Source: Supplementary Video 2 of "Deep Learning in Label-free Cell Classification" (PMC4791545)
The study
The authors image unlabelled cells in fast microfluidic flow by time stretch quantitative phase imaging, extract size, phase and optical loss features, and test whether machine learning can classify cell types from them.

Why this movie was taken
It illustrates the raw phase measurement for SW-480 human colon cancer epithelial cells in suspension; a companion video covers OT-II hybridoma T cells. No stain is used. Left: a map reconstructed from successive line scans, lateral position (along the line of laser light) against flow position, axes in µm; its colour appears to show optical path difference, but no colour bar is printed. The dashed line at flow position 0 carries four coloured marks. Right: optical path difference (nm) against time (µs) at those marks: cyan -34, green -11, yellow 11, red 34 µm. The full traces are drawn from the start; a vertical dashed line marks the current time. The printed clock runs from 0 to 847 µs over 401 frames, about 2.1 µs apart. The methods give a flow speed of 1.3 m/s.

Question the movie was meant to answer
What optical path difference do flowing cells induce at different lateral positions, and how does it vary over time?

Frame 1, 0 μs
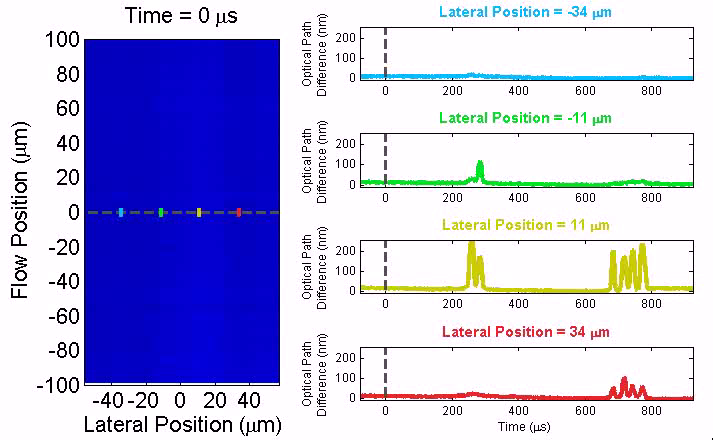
SW-480 cells are human colon cancer epithelial cells that normally grow attached to a surface and to one another. Here they are suspended, a state in which detached epithelial cells usually round up as their cortical actomyosin pulls the surface in. Nothing is stained: the contrast comes from the cell's own contents. Protein, nucleic acid and lipid raise the refractive index above that of the medium, so light crossing a cell is delayed in proportion to its thickness and how densely it is packed. Optical path difference therefore reports roughly the dry mass along each light path, and the experiment asks how it varies across the stream as cells pass.

At 1.3 m/s, the 847 µs recording samples about 1.1 mm of stream, and a 15 µm cell would cross the line in about 12 µs. That is far too fast for growth or migration, so the signal should change mainly because cells are carried past.

At present only medium fills the imaged stretch: the map is nearly uniform and all four positions sit near baseline, within about 20 nm of zero. The pre-drawn traces show later peaks near 260–290 and 680–790 µs, mostly at 11 µm, so the cells probably arrive in two groups, perhaps incompletely separated clumps.

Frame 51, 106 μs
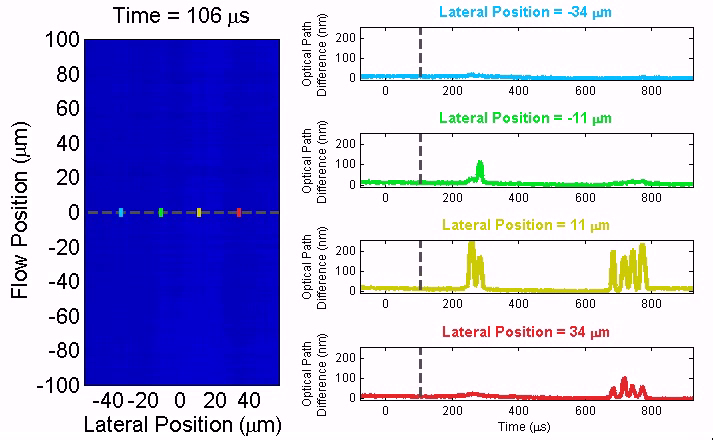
No cell reaches the line during these 106 µs. At 1.3 m/s about 140 µm of stream has gone by, roughly nine lengths of a 15 µm cell, and it holds only medium: the map stays uniform and all four positions remain within about 20 nm of zero. The faint banding in the map is no larger than the variation between scans, so it is not evidence of cell fragments or small vesicles, although material with very little dry mass could be hidden in it.

This empty stretch shows how the suspension is spaced. Long cell-free gaps next to closely packed peaks fit a dilute suspension in which some SW-480 cells travel together, perhaps still held by residual cell–cell adhesion, though chance arrivals could look similar. It also sets the reference: the coming peaks of about 100–250 nm stand far above the medium, so they can be attributed to the cells' own contents.

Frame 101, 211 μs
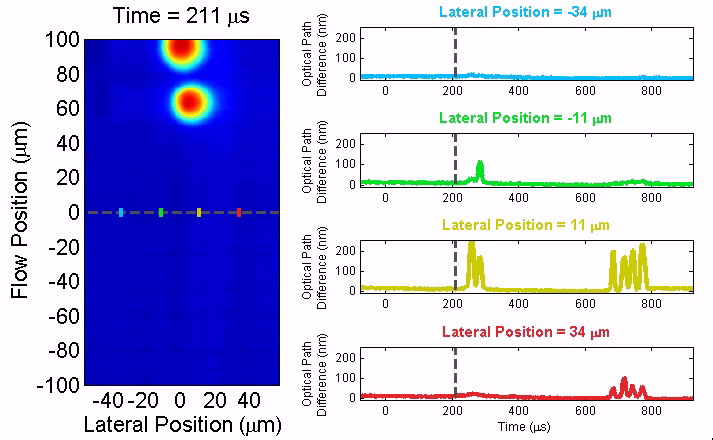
Two rounded SW-480 cells are being carried toward the line, one behind the other. The first entered at about 175 µs and is now about 64 µm away, and the second follows with its centre about 32 µm behind. At 1.3 m/s they should cross near 260 and 285 µs, matching the first pair of peaks. Because the map is built from line scans, each cell's steady shape here cannot show stiffness.

Each cell's optical path difference is greatest centrally and falls off smoothly, as expected for a rounded body thickest in the middle; the nucleus is not resolved. A narrow strip of near-baseline medium separates them, weakening my suggestion of an adherent clump for this pair, so they probably travel as neighbours. Their signal spans roughly 25 µm, wider than my 15 µm example, though blur may contribute. The second cell lies nearer lateral zero, so its lower later peak at 11 µm probably reflects off-centre sampling, not less dry mass.

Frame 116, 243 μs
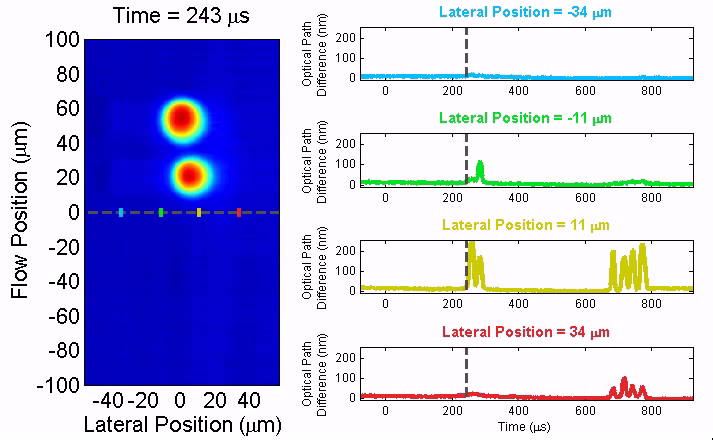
The two SW-480 cells show no change of their own as the pair nears the line: their centres are now about 21 and 54 µm away. Each map advances about 43 µm in 32 µs, the stated 1.3 m/s. Because the map is assembled from line scans, however, their constant 32–33 µm spacing cannot independently show that they travel together.

The trailing cell, now wholly in view, is slightly the larger: its signal spans roughly 27 µm along the flow against about 23 µm for the leader, with a broader region of high optical path difference. It probably carries more dry mass, which supports off-centre sampling as the cause of its lower peak at 11 µm. The difference could reflect cell-cycle stage, since cells build mass before dividing, or ordinary variation within this cancer line; focus could also contribute. Only medium follows for at least 30 µm, so these two cells form an isolated pair rather than the front of a longer train.

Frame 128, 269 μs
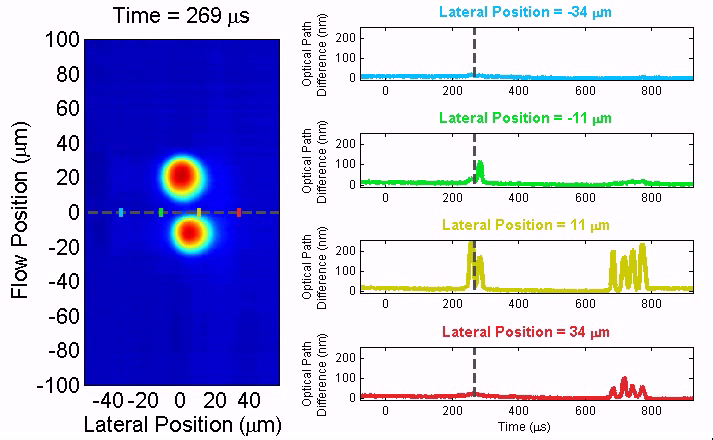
The leading SW-480 cell has now crossed the line, and the signal at 11 µm rises and falls as its thin edge, thick middle and trailing edge pass in turn. The cell reaches the line at about 250 µs, centres on it near 260 µs and clears it just before 269 µs. That passage of nearly 20 µs fits a signal about 23 µm long at 1.3 m/s.

The trace reaches the top of its axis, about 250 nm, although the mark lies some 5 µm from the cell's centre, so the central delay may be higher. With the refractive increment usual for protein, 250 nm means roughly 1.3 pg of dry mass per µm² if light passes once. A closely related instrument from the same laboratory reflects light back through the cells from a mirrored channel floor (PMC6668572); if both passes are counted here, the value is nearer half that.

At −11 µm the signal rises by only about 20 nm, since that mark lies just beyond the cell's edge. Much fainter rises, about 10 nm, accompany the cell at 34 and even −34 µm, far outside its footprint. They are more likely optical spread or reconstruction error than cell material. The larger cell, about 21 µm away, is centred near lateral zero, between the inner marks, which explains its coming peaks at both.

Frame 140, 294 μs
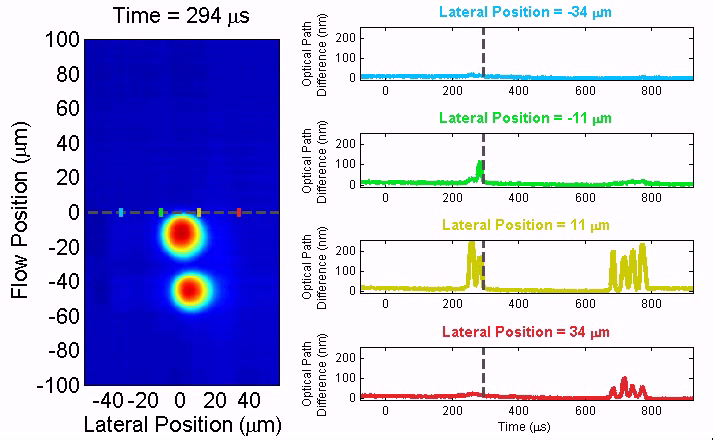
The larger SW-480 cell has now been carried through the line. Its front edge arrives near 274 µs, its thick middle crosses near 285 µs, and its rear edge is just leaving at 294 µs. About 20 µs at 1.3 m/s fits its 27 µm signal.

The dense centre passes between the two inner marks, so each samples only a thinner flank: about 170 nm at 11 µm and 115 nm at −11 µm. A uniform sphere of that width, centred about 1 µm from lateral zero, would give nearly this ratio and a central delay of roughly 250 nm. That supports off-centre sampling, not dilute contents, as the reason for its lower peak. It also shows why one trace cannot report a cell's mass: the whole lateral profile must be integrated.

The outer marks record no distinct cell peak. Only medium fills the 100 µm upstream, so the pair is isolated.

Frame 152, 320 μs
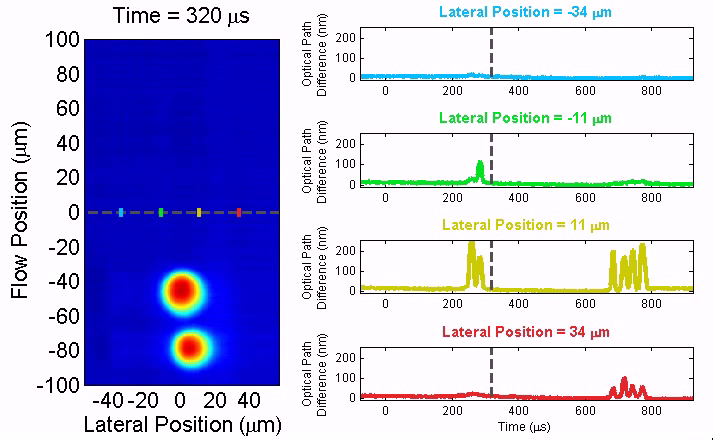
Neither SW-480 cell visibly changes in these 26 µs. Flow carries both about 34 µm farther past the line, and all four positions return to baseline. The signal drops without a trailing tail, so neither cell leaves detectable shed material behind, and at least 100 µm of medium follows.

Each cell's signal is about as wide across the stream as along it, roughly 24 and 27 µm. The lateral size does not depend on the assumed speed, so the match supports both the 1.3 m/s scaling and a nearly round outline at the scan, with no strong stretching by flow.

Extending my sphere estimate, and assuming a single pass, the larger cell would hold about 500 pg of dry mass, or half that if light crosses it twice. Spread through a 27 µm sphere, 500 pg is only about 50 mg/mL. Cultured HeLa cells hold roughly 75–80 mg/mL of protein plus about 30 mg/mL of lipid in their cytoplasm (PMC9597509), so the signal probably overstates the cell's true diameter through blur. Swelling or a less dense cell could contribute.

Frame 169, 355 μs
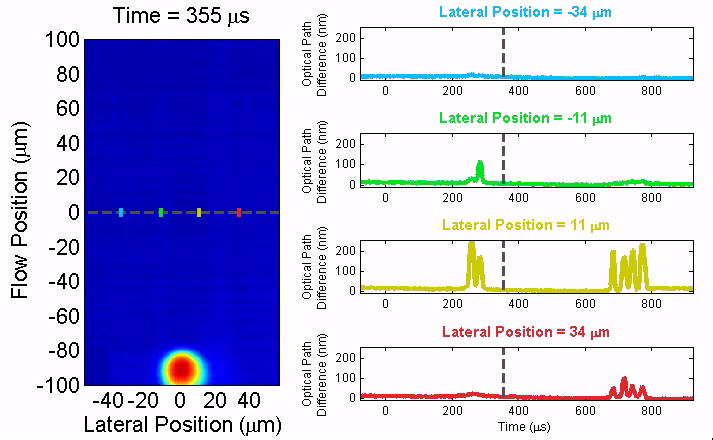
Neither SW-480 cell visibly changes. Flow simply carries the smaller leader out of the imaged stretch by about 345 µs and the larger cell to about 92 µm past the line, at the same 1.3 m/s. The larger cell keeps its round, centrally peaked signal, but this shape was recorded once, at the scan, so it cannot show whether the cell stayed unchanged afterward.

Only medium fills the 100 µm upstream, so no cell should arrive before about 430 µs. The traces stay near baseline until about 675 µs, suggesting a gap of roughly 0.5 mm behind this pair, although a small cell could pass between the marks. That fits sparse, uneven spacing of suspended cells without requiring adhesion.

A faint lateral halo accompanies each cell, reaching tens of micrometres to either side, while farther toward the edge of the stream the signal dips slightly below baseline as the cells pass. Cell material could not lower the delay in this way unless it were less dense than the medium, so the halo is more likely optical spread or reconstruction error than matter around the cells.

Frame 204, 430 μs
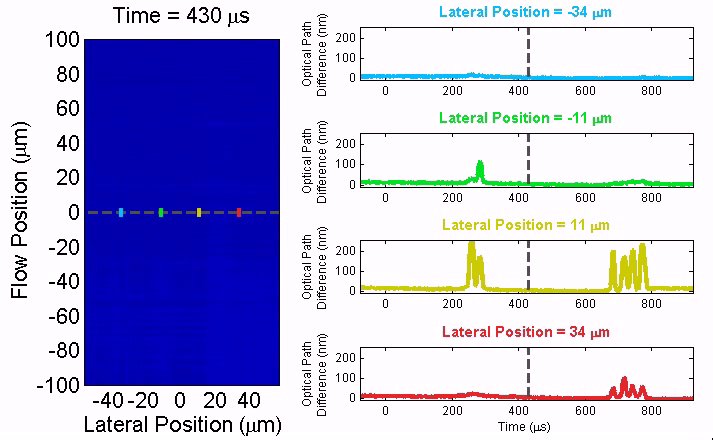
Neither SW-480 cell does anything new. Flow carries the larger one out of the imaged stretch by about 372 µs, leaving only medium behind it. All four positions stay near baseline.

The full 200 µm map is now cell-free across its lateral width, so at 1.3 m/s no cell can reach the line before about 507 µs. This excludes a small cell slipping between the marks, a possibility I had left open, for roughly the first 280 µm behind the pair. A cell fragment several micrometres thick, at usual cell density, should delay light by tens of nanometres. Its absence argues against substantial cell breakup in this stretch, although small vesicles would remain hidden.

The baseline settles roughly 10 nm lower than before the pair, gradually and at several marks, including those the cells missed. That is more likely measurement drift than a change in the medium caused by the cells.

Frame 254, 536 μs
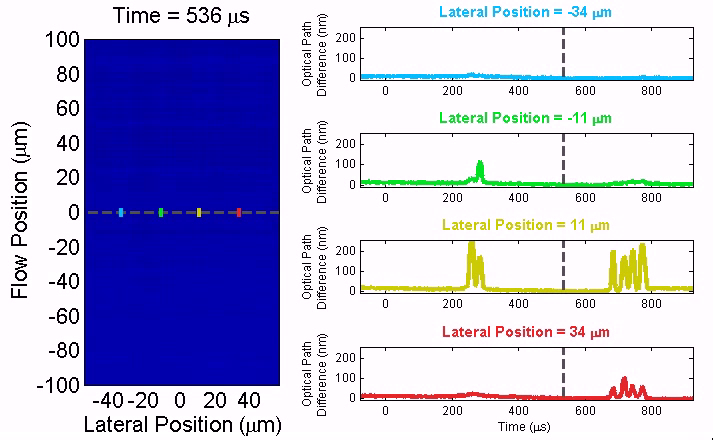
No SW-480 cell enters the imaged stretch. Medium fills the whole map, and all four positions stay close to zero, so no cell can reach the line before about 613 µs. The stretch cleared across its full lateral width now reaches about 0.4 mm behind the pair, still without a detectable cell or large fragment.

The traces put the next cells' front edge near 675 µs, roughly 180 µm upstream. Six main peaks in 1.1 mm would average one cell per 180 µm if each peak is one cell. One 0.5 mm gap could then easily arise by chance, but four of the five intervals being only about 30–45 µm looks more clustered than random. That qualifies my suggestion that sparse random spacing is enough. Loose adhesion could group the cells, but so could flow: in other fast microchannels, hydrodynamic interactions line cells up in closely spaced trains. Six cells, in a clip possibly chosen to show them, cannot decide between these.

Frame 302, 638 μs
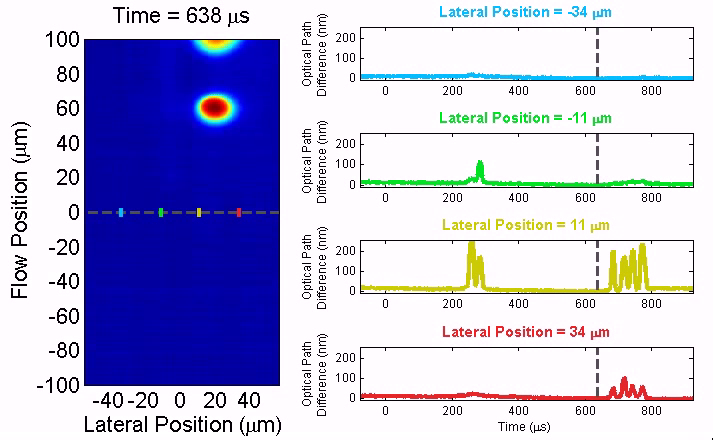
Flow brings the next SW-480 cell into the imaged stretch at about 600 µs, ending a gap of roughly 0.5 mm that is now cell-free across its full lateral width. At 638 µs the cell's centre is about 60 µm upstream, so at 1.3 m/s it should cross near 684 µs, matching the first late peak. Its dense middle lies between the marks at 11 and 34 µm, explaining the coming unequal peaks there.

A second cell is entering in nearly the same lateral lane. About 20 µm of medium separates them, so this pair is not a tight clump. In a closely related instrument from the same laboratory, sheath fluid squeezes cells into a central stream (PMC6668572), so a shared lane is expected without adhesion. The earlier pair travelled 15–20 µm to one side, so the stream was either that wide or shifted during the long gap.

The leader's signal is about 25 µm across the stream but only 19–20 µm along it. It may be genuinely oval, although lateral blur or a cell faster than the assumed speed could produce the same shape.

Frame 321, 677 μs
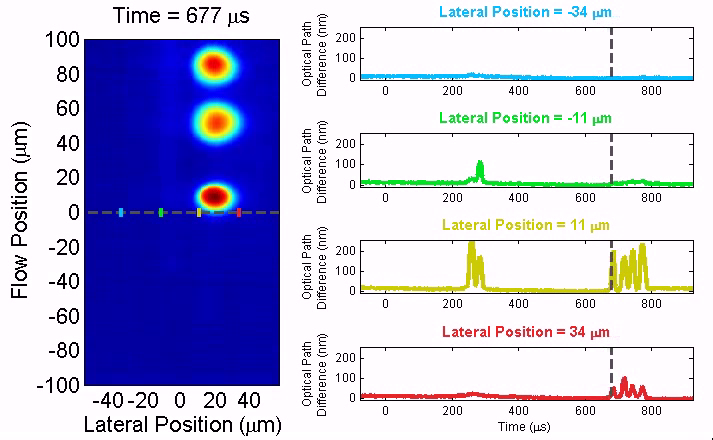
Flow brings the leading SW-480 cell's thin front edge to the line at 677 µs, where the signal at 11 µm starts to climb. A third cell entered at about 656 µs. Cells two and three, now about 52 and 85 µm upstream, should cross near 717 and 742 µs, matching the next peaks.

The second cell has the widest signal, about 26–28 µm, yet a lower central optical path difference than the smaller leader. Since the map shows both centres, off-centre sampling cannot explain this. Summed over its footprint, however, its delay is about a third larger, so it probably holds more dry mass in a body that is more dilute or thinner along the light path. Poor focus could flatten its centre, but would not be expected to add that much total delay.

All three signals are longer across the stream than along it: by about 15% for the second and third cells and 30% for the leader. The first pair was nearly round. An elongation shared by this whole group is more simply explained by lateral blur in this lane, or by a flow faster than assumed, than by three oval cells; only the leader's extra elongation may be its own shape.

The three share one lane within about 2 µm, as sheath focusing would produce, and medium separates them, so a tight clump is unlikely but loose adhesion remains possible.

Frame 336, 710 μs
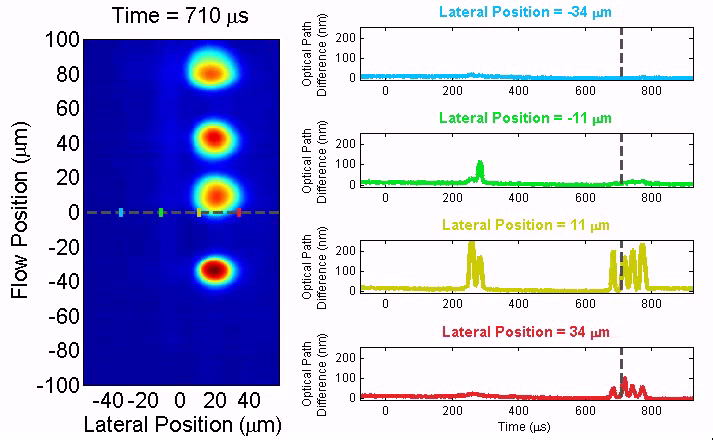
Flow carries the oval SW-480 leader through the line and brings in a fourth cell, which entered at about 689 µs. The leader clears the line by about 692 µs. Its dense middle passes between two marks, giving about 200 nm at 11 µm and only about 50 nm at its edge at 34 µm. The second cell's thin front is now arriving.

The fourth cell is uneven: its highest optical path difference lies toward its front, with a thinner or more dilute shoulder behind. An off-centre nucleus, a bleb or temporary deformation could produce this, and the single scan cannot separate them. It should cross near 772 µs, matching the tallest late peak at 11 µm, although the leader has the higher centre. The fourth cell lies slightly nearer that mark, so peak height there cannot rank the cells' contents.

All four cells occupy nearly one lane, about 43, 33 and 38 µm apart. Because sheath focusing alone can set a common lane, the lane says little about adhesion. The medium visible between the cells is the better evidence, and it argues against a tight clump.

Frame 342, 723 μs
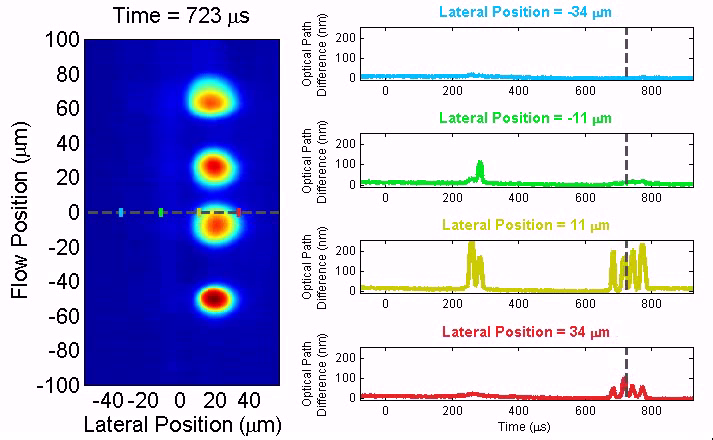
Flow carries the second SW-480 cell's thick middle through the line at about 717 µs, as predicted, and its thinner rear is still crossing at 723 µs. None of the four cells visibly changes itself.

This cell gives about 100 nm at 34 µm, twice the leader's value, but only about 175 nm at 11 µm, slightly less than the leader. Because both cells pass at nearly the same lateral position, the traces support what the map showed: the second cell spreads its contents over a wider area, with a less steep profile. Its centre reaches only about four-fifths of the leader's delay, but its footprint is roughly two-thirds larger, so its total delay is still about a third greater. A low peak here therefore marks a broader, less compact cell, not one with less dry mass.

The fourth cell is followed by about 20 µm of medium, so nothing is touching it from behind.

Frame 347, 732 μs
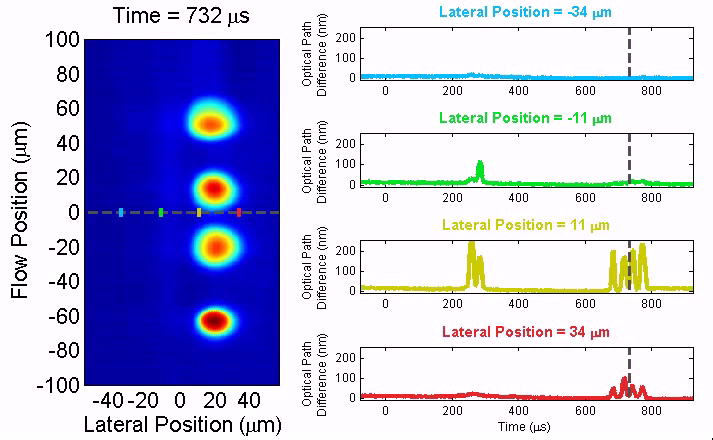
Flow carries the second SW-480 cell clear of the line by about 728 µs and brings the third cell's thin front edge there at about 732 µs. In between, medium passes for only a few microseconds. That strip is about 8–10 µm wide, so these cells are close neighbours but do not appear to touch. The strip's centre stays roughly 20 nm above background; blur from both cells could account for this, but a thin tether could also go undetected.

The third cell, centred about 13 µm upstream, should still cross near 742 µs. It spans about 22–23 µm along the flow and has a higher central optical path difference than the wider second and fourth cells, but a lower one than the oval leader. Within this group, the cells with smaller footprints have the denser or thicker centres. Footprint varies about 1.7-fold, but total delay only about 1.35-fold, with the leader lowest. The wider cells thus probably hold somewhat more dry mass but pack it less densely or in a flatter body. Differing focus could exaggerate the trend, but should not by itself create the extra total.

The fourth cell keeps its recorded shoulder, and at least 30 µm of medium follows it.

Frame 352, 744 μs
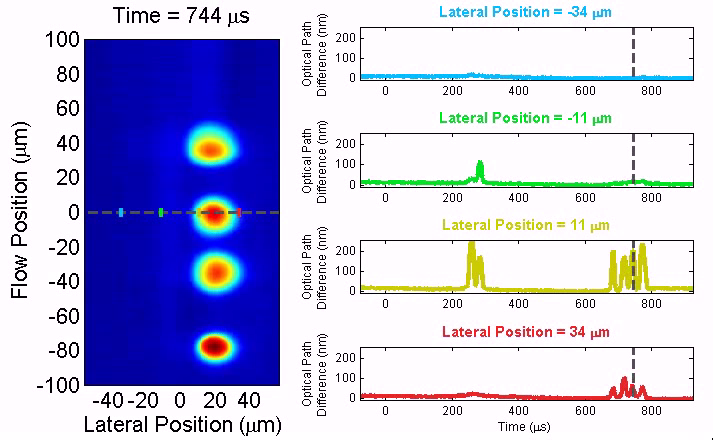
Flow carries the third SW-480 cell's thick middle through the line at about 743 µs, as predicted, and its rear half is still crossing. It has a nearly symmetrical signal front to back, unlike the fourth cell's uneven one, so this scan shows no obvious shoulder or bleb.

This cell gives about 200 nm at 11 µm and 60 nm at 34 µm, close to the oval leader's 200 and 50 nm, although the leader's centre is clearly higher. The two therefore differ mainly in their cores, between the marks, probably through greater thickness or denser packing in the leader. The 60 nm reading so near the third cell's visible edge also hints that lateral blur extends its signal, so its true body may be narrower.

The fourth cell, about 36 µm upstream, is still due near 772 µs. Roughly 50 µm of medium follows it, so no fifth cell can arrive before about 820 µs, and this train ends at four.

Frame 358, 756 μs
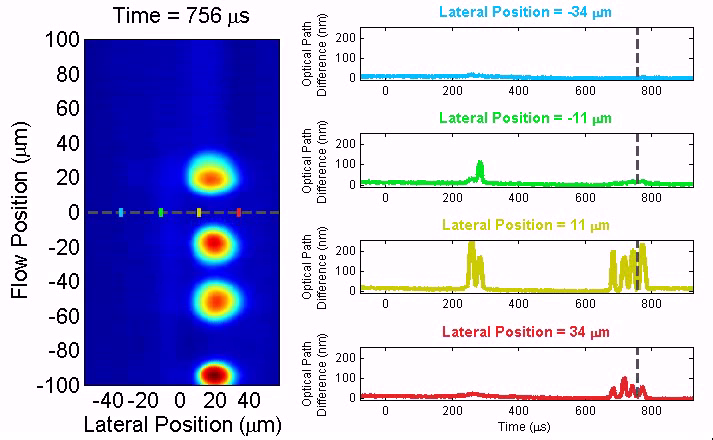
Flow carries the third SW-480 cell clear of the line by about 752 µs, and the four positions return close to baseline as medium passes. About 17 µm of medium separates it from the fourth cell, so these two are not touching either. The fourth cell's front edge should arrive near 765 µs.

The fourth cell's recorded peak lies about 9 µm behind its front but 16 µm ahead of its rear. Its neighbours share the lane, and presumably similar shear, yet look nearly symmetrical front to back. The asymmetry is therefore more likely its own, such as a bleb or uneven rounding after detachment, though rotation or a brief disturbance remains possible. An off-centre nucleus, which I suggested earlier, is a weaker explanation: in other cell types the nucleus is often less dense than the cytoplasm, so peak delay need not mark it.

About 64 µm of medium follows, ruling out a fifth cell before about 833 µs.

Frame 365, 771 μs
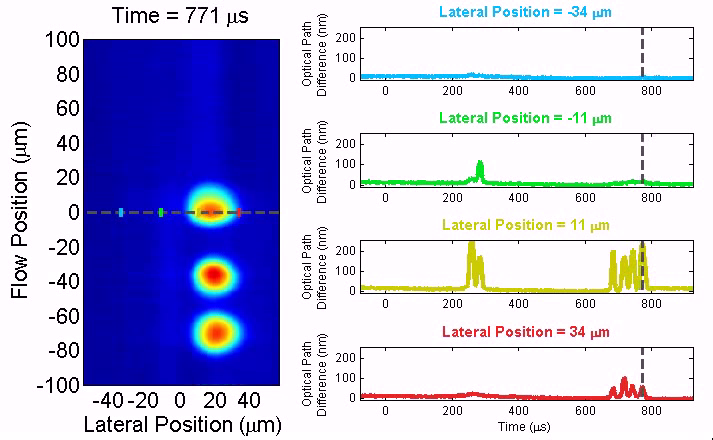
Flow brings the fourth SW-480 cell's thick front half onto the line at about 771 µs, as predicted, while the oval leader leaves the imaged stretch by about 768 µs. The fourth cell's front edge arrived near 765 µs, so its signal climbs to its peak in only about 6 µs. The thinner or more dilute shoulder, still upstream, should make the fall slower.

The peak is about 235 nm at 11 µm but only about 60 nm at 34 µm, against 175 and 100 nm for the similarly wide second cell. The fourth cell travels about 3–4 µm nearer the 11 µm mark, so position probably explains most of that difference. The two wide cells hold different positions, so size alone does not set the lane; the fourth cell's uneven shape might contribute, as might chance.

More than 80 µm of medium follows, so no fifth cell should reach the line before the recording ends.

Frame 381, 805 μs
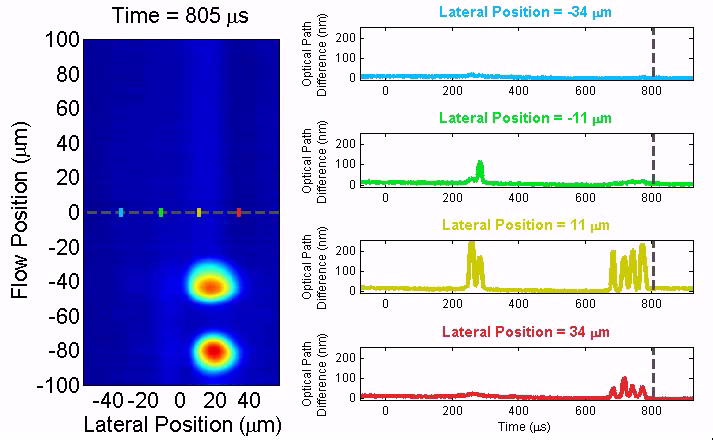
Flow carries the fourth SW-480 cell clear of the line by about 784 µs and takes the second out of the imaged stretch by about 802 µs. At 11 µm the signal rose in about 6 µs but, as predicted, took about twice as long to fall as the thin or dilute rear passed. That shoulder spans most of the cell's width and tapers behind, favouring uneven rounding or a broad bleb over a narrow protrusion. A smaller cell overlapping it also remains possible.

All four positions now lie near baseline. A faint strip extends upstream along the cells' lane, but it is too uniform to suggest shed material, and after this train the baseline is slightly higher at 11 µm yet lower at 34 µm. Drift or reconstruction error is likelier. With 100 µm of medium upstream, no cell should arrive before about 882 µs, beyond the end of the clock.

